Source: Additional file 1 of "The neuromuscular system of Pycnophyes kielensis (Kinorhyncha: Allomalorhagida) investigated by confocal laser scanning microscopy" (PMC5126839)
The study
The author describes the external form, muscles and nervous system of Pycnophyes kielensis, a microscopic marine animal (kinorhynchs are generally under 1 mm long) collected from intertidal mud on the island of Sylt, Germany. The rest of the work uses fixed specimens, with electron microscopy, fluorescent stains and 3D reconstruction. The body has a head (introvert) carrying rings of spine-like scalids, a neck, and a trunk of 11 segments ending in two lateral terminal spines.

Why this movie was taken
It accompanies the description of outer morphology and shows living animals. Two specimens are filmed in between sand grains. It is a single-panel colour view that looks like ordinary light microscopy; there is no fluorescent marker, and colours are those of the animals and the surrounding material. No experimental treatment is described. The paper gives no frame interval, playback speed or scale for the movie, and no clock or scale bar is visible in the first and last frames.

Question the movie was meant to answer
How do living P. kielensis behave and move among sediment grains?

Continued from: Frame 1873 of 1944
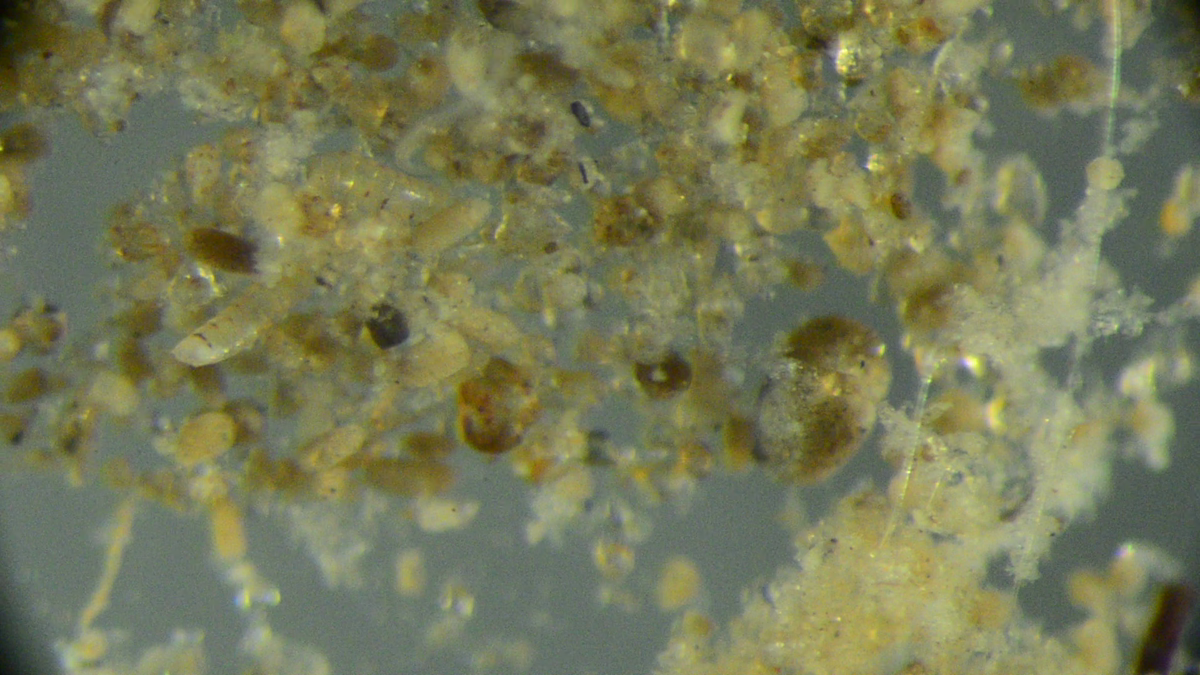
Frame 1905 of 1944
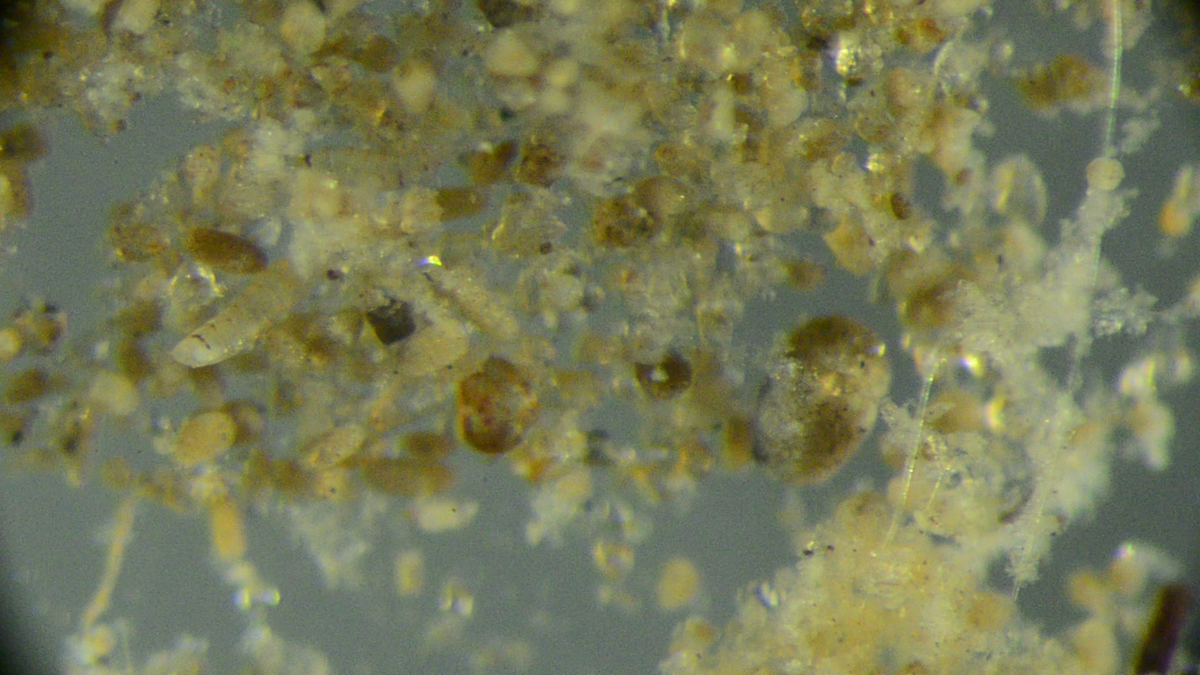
The second kinorhynch flattens and rolls its arched trunk until it lies almost straight beside the floc. At first, bright and dark bars cross the arch at several joints. The curve then lowers and straightens, probably as longitudinal muscles relax on its concave side or shorten on the other. Late on it shows a broad, smooth face with dark marks along its lower margin, which fits a roll, and a dark mark stands clear at its rear end. A broad, blurred band briefly sweeps over it, so its fading is partly cover. Two brown grains then move into the gap beyond it, displaced by the trunk, by the worm-like strand or by both.

The elongated body keeps its shape as it turns and darkens, supporting the particle reading. The hooked strand straightens before disappearing, as a flexible worm would.

The first animal's rear stays in place while its cross-bands become clearer, fitting a slight roll. The small dark grain turns early and then stops, possibly nudged by the hidden front. Neither introvert is visible.

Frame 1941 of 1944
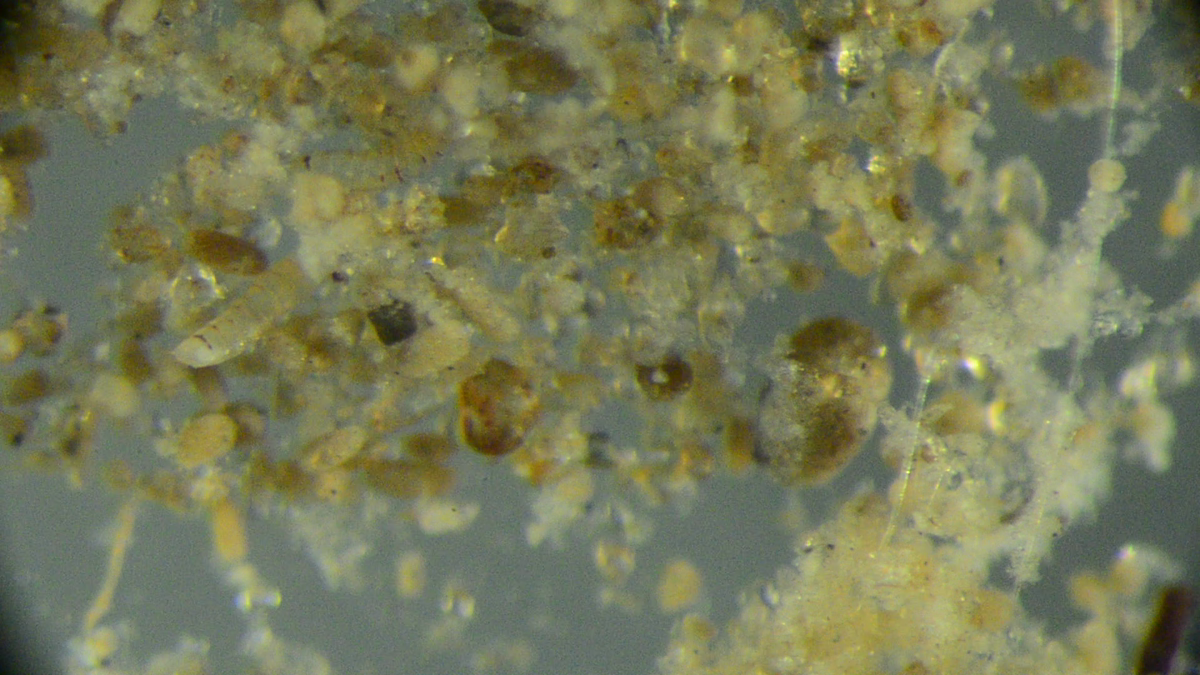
The second kinorhynch lies almost straight among the debris and now hardly moves, its curl undone. Its finely banded trunk becomes a little clearer, with the dark mark at its rear and smaller marks along its lower margin that rise gently toward the far end. Longitudinal tension on its two sides may now be nearly balanced, with body fluid and jointed plates holding the trunk straight.

Beyond it, the pale, curved strand sweeps across the two brown grains and fades, then a broader blurred band appears there and a larger brown grain moves in. The band shows no joints and may be the same worm out of focus or another flexible body. The brown grains shift while the kinorhynch barely moves, so the worm is the likelier cause here.

The first animal and the small dark grain hardly move. The movie nears its end with bending and rolling much clearer than forward travel; head eversion has been seen, but scalid grip remains unproven.

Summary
P. kielensis moves as a jointed, armoured tube. In kinorhynchs generally, dorsoventral muscles raise body pressure to push out the introvert, retractors pull it back or draw the trunk forward, and longitudinal muscles bend the trunk at its joints (PMC4021568). The movie has no clock, so times are frame numbers. The first animal threads its front between grains by 157, spreads its scalids against a small dark grain before 241, and draws its whole trunk forward by about two-thirds of a trunk length between 313 and 433, then everts and withdraws its head. It folds into a tight C by 593 and afterwards stays near that spot, bending and rolling its exposed rear. The second animal is already at the floc by 313. It everts its head there, again between 433 and 593, and probably near 649–665, 813 and 877–897. Two dark-marked rears visible together before 593 confirm two animals. The second repeatedly curls and straightens around a rear that often stays fixed (853–1905), crosses the floc after 1673, and lies nearly straight at the end. A slender strand, probably a nematode-like worm, crosses the scene from about 1237. Muscle actions are inferred from body shape throughout.

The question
The movie answers the question partly. Living P. kielensis work among particles by probing, everting and withdrawing the head, bending sharply, rolling and shoving loose detritus, without visible swimming or gliding. Forward travel is brief, clearest in the intervals ending at 157 and 433; in the second, the rear catches up with a front that moves much less. Scalids on an everted introvert show near 189–213 in the first animal and near 309–317 and 521–533 in the second. They touch a grain in the first case and open water in the others, so the movie does not show whether they anchor the body or gather food. The heads are hidden for long periods, and without a time or length scale neither speed nor cycle rate can be measured in real units.

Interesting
1. Both animals stay at one floc for most of the movie; the first animal's rear mark wanders by only about a sixth of a trunk length between 1233 and 1873. They could be feeding, sheltering or entangled. I am confident of the residence and unsure of its cause. Offering fluorescently labelled diatoms or bacteria beside clean flocs, then examining the gut, would test feeding.

2. The second animal repeatedly everts its head into open water (309–317, 521–533). Scalids cannot grip water, so eversion may also serve sensing or searching, not only traction. I am confident of the eversions and unsure of their function. Comparing how often animals evert toward food-scented and plain water would test a sensory role.

3. The first animal's exposed rear repeatedly rolls about its long axis as marks and beaded margins change faces (741, 1125, 1193, 1741). Rolling could help scalids reach new surfaces or free a wedged trunk. I am moderately confident, since tilt could mimic part of it. Filming from two angles would test it.

4. The floc changes shape and grains turn as the second trunk flexes (677, 1365, 1673), so kinorhynchs may locally rework sediment. Late in the movie the worm-like strand is an equally good mover of debris beyond the floc. Tracking labelled particles in mud with kinorhynchs alone, nematodes alone and neither would separate their effects.

